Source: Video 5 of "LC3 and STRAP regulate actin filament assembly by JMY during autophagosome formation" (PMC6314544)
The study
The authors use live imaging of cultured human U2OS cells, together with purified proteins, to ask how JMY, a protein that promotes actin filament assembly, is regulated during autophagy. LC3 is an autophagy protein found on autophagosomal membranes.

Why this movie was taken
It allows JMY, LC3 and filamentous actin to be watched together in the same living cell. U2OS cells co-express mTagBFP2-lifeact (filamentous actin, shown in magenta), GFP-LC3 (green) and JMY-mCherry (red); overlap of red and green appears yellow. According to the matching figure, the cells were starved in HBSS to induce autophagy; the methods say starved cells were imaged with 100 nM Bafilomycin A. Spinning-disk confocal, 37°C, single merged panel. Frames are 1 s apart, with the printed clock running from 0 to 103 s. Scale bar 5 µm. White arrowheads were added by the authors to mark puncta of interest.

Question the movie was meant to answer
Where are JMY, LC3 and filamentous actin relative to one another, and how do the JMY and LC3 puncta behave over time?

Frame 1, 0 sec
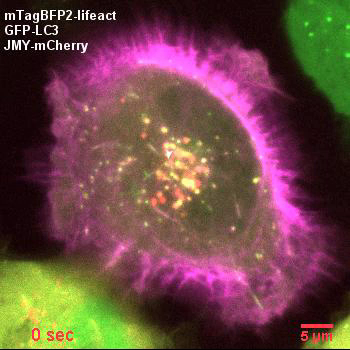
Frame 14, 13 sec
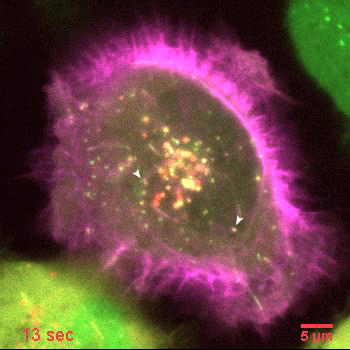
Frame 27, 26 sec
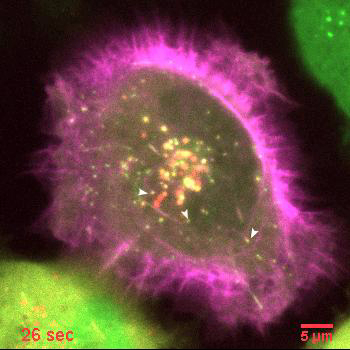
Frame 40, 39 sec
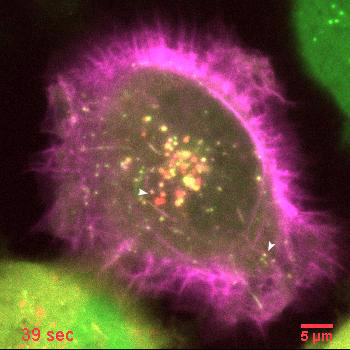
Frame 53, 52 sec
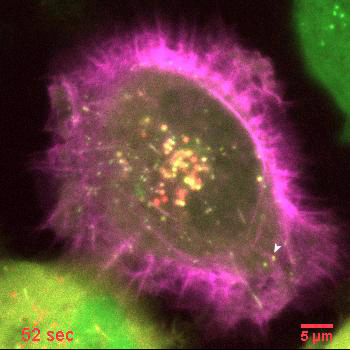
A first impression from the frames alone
A stationary JMY-LC3 punctum with strong lifeact sets off by leaving its filaments behind. Frames: the punctum carries strong lifeact for about 15 s without travelling, then moves at about 0.25 µm/s while a lifeact patch stays at the departure site and fades. The first punctum does the same at about 43 to 49 s (frames 44 to 50). Known: beads coated with actin nucleators can sit in a filament cloud until it breaks to one side. Inference: filament assembly may be on before motion, and asymmetry may be the switch. A motor pulling the membrane out of an actin anchor would give the same picture, so actin could be holding rather than pushing.

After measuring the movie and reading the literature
Parked autophagy vesicle sheds actin when it departs
One small autophagy vesicle sat nearly still for about 15 seconds with a strong actin-filament signal on it, then moved off and left an actin patch that faded within seconds, which hints that it was already building actin while parked.

What could not be shown comes first. Whether actin asymmetry triggers departure was tested and not supported in 3 of 3 departures: before the first, front-rear difference equals side-to-side difference and jumps only after 0.34 µm of movement; the third shows some rise, but during creep. Filament turnover on the parked vesicle, a resolved shell, and drug treatment with an actin marker cannot be tested with these movies.

The first reader's observation itself is real. A JMY/LC3 punctum in the lower right of the cell creeps about 0.4 µm in 15 s and carries strong lifeact. At frame 17 it accelerates to 0.35-0.4 µm/s and turns from white-pink to yellow while a magenta patch stays at the vacated site. The patch is about three times the 99th percentile of local background and fades with a time constant near 3 s. Drift, focus and colour lag do not explain it.

The same punctum stops and leaves twice more. Its lifeact ratio fell at 3 of 3 departures, but the later two patches are marginal against a noisier background, and a second punctum touches it during one. A companion punctum seems to do the same, by eye only. Among other puncta, 4 of 5 readable departures left no sustained patch, and pooled over all puncta the ratio hardly depends on speed. This is therefore not a general rule in this cell. In Video 4, 1 of 2 arrowed JMY foci creeps with actin, then pulls away on a tail rooted in it.

Meaning: a signal that lasts 15 s on a parked vesicle, but dies within seconds once abandoned, suggests ongoing assembly while parked. That is an inference from one patch, which may decay faster once detached. What starts the motion is open. Release from a tether under constant nucleation fits as well as a symmetry break. A motor pulling the vesicle from an actin anchor is less likely, since CK666 makes such vesicles nonmotile (Video 6, 47% against 3% fast tracks), but it is not excluded for this vesicle.

The paper shows this cell in Fig 2D and counts halos and polarized networks on beads in Fig 8E; in the passages read I found no account of the transition on a vesicle. Coated beads and actin clouds on mitochondria already show this kind of event. It is a new case of a known kind, modest in interest and thin in number.

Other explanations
1. Release from a tether with nucleation constant: actin density then just follows 1/speed (about 35% as the switch). For: inverse speed-lifeact relation and no early asymmetry; the paper reports JMY vesicles on VAP-A tubules. Against: nothing measured here.
2. A motor pulls the membrane out of an actin anchor (about 15%). For: clean separation from a static patch and a faint tail at first. Against: CK666 stops rather than frees these vesicles; the Video 4 body extends into a tail following the focus. Not excluded for this punctum: no motor or microtubule marker, and CK666 is a population result in other cells.
3. Chance parking on an existing actin spot, or stable bound filaments without new assembly (about 10%). Against: lifeact accompanies the same punctum through three stops.
4. Colour lag or compression (about 5%). One second of lag at 0.25 µm/s gives at most 1.5 px, but the patch stays fixed while LC3 goes 5 px or more away. Frames 18-19 coincide with a frame-difference step of about 7 against 5.4, so the 0.49 dip may be exaggerated; registration is unchanged there.

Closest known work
Nearest opened: PMC11076292 (passages), which states that metaphase mitochondria are enveloped in F-actin clouds whose stochastic symmetry breaking gives comet tails and bursts of motility (crediting an earlier paper I did not open). Same kind of event on an organelle in cells; differs in organelle and cell-cycle state. 
PMC2738636 (passages): ActA beads build a shell, break it, leave it and move; pulsatile motion is repeated symmetry breaking. Same sequence, in vitro beads about 5 µm.
PMC6314544 (source): tails on motile vesicles, halo or polarized network on beads; not the transition on a vesicle.
PMC4532831 (passages): JMY nucleates actin at autophagosomes via its LC3-interacting region; no departures in the passages read.
PMC532387 and PMC3891563: abstracts only.
Left as new: one JMY/LC3 punctum in a cell that is lifeact-rich while parked and leaves a short-lived patch when it goes.

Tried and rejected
Asymmetry before motion as the switch: not shown in 3 of 3 departures.
Patch as a general rule: rejected; 4 of 5 readable departures of other puncta left no sustained patch.
Automated departure survey, 36 candidates: includes linking errors and bright-lamella puncta, and its pattern fits regression to the mean; no population claim is made.
Pooled speed vs blue/green over all puncta: nearly flat, 0.84 at rest to 0.77 when fast.
Lead/lag of speed and lifeact: peaks at lag -1 to 0, uninformative at 1 s sampling.
Second arrowed focus in Video 4: moving along a bundle, not interpretable.
Drift, focus loss and colour lag: do not explain patch 1.

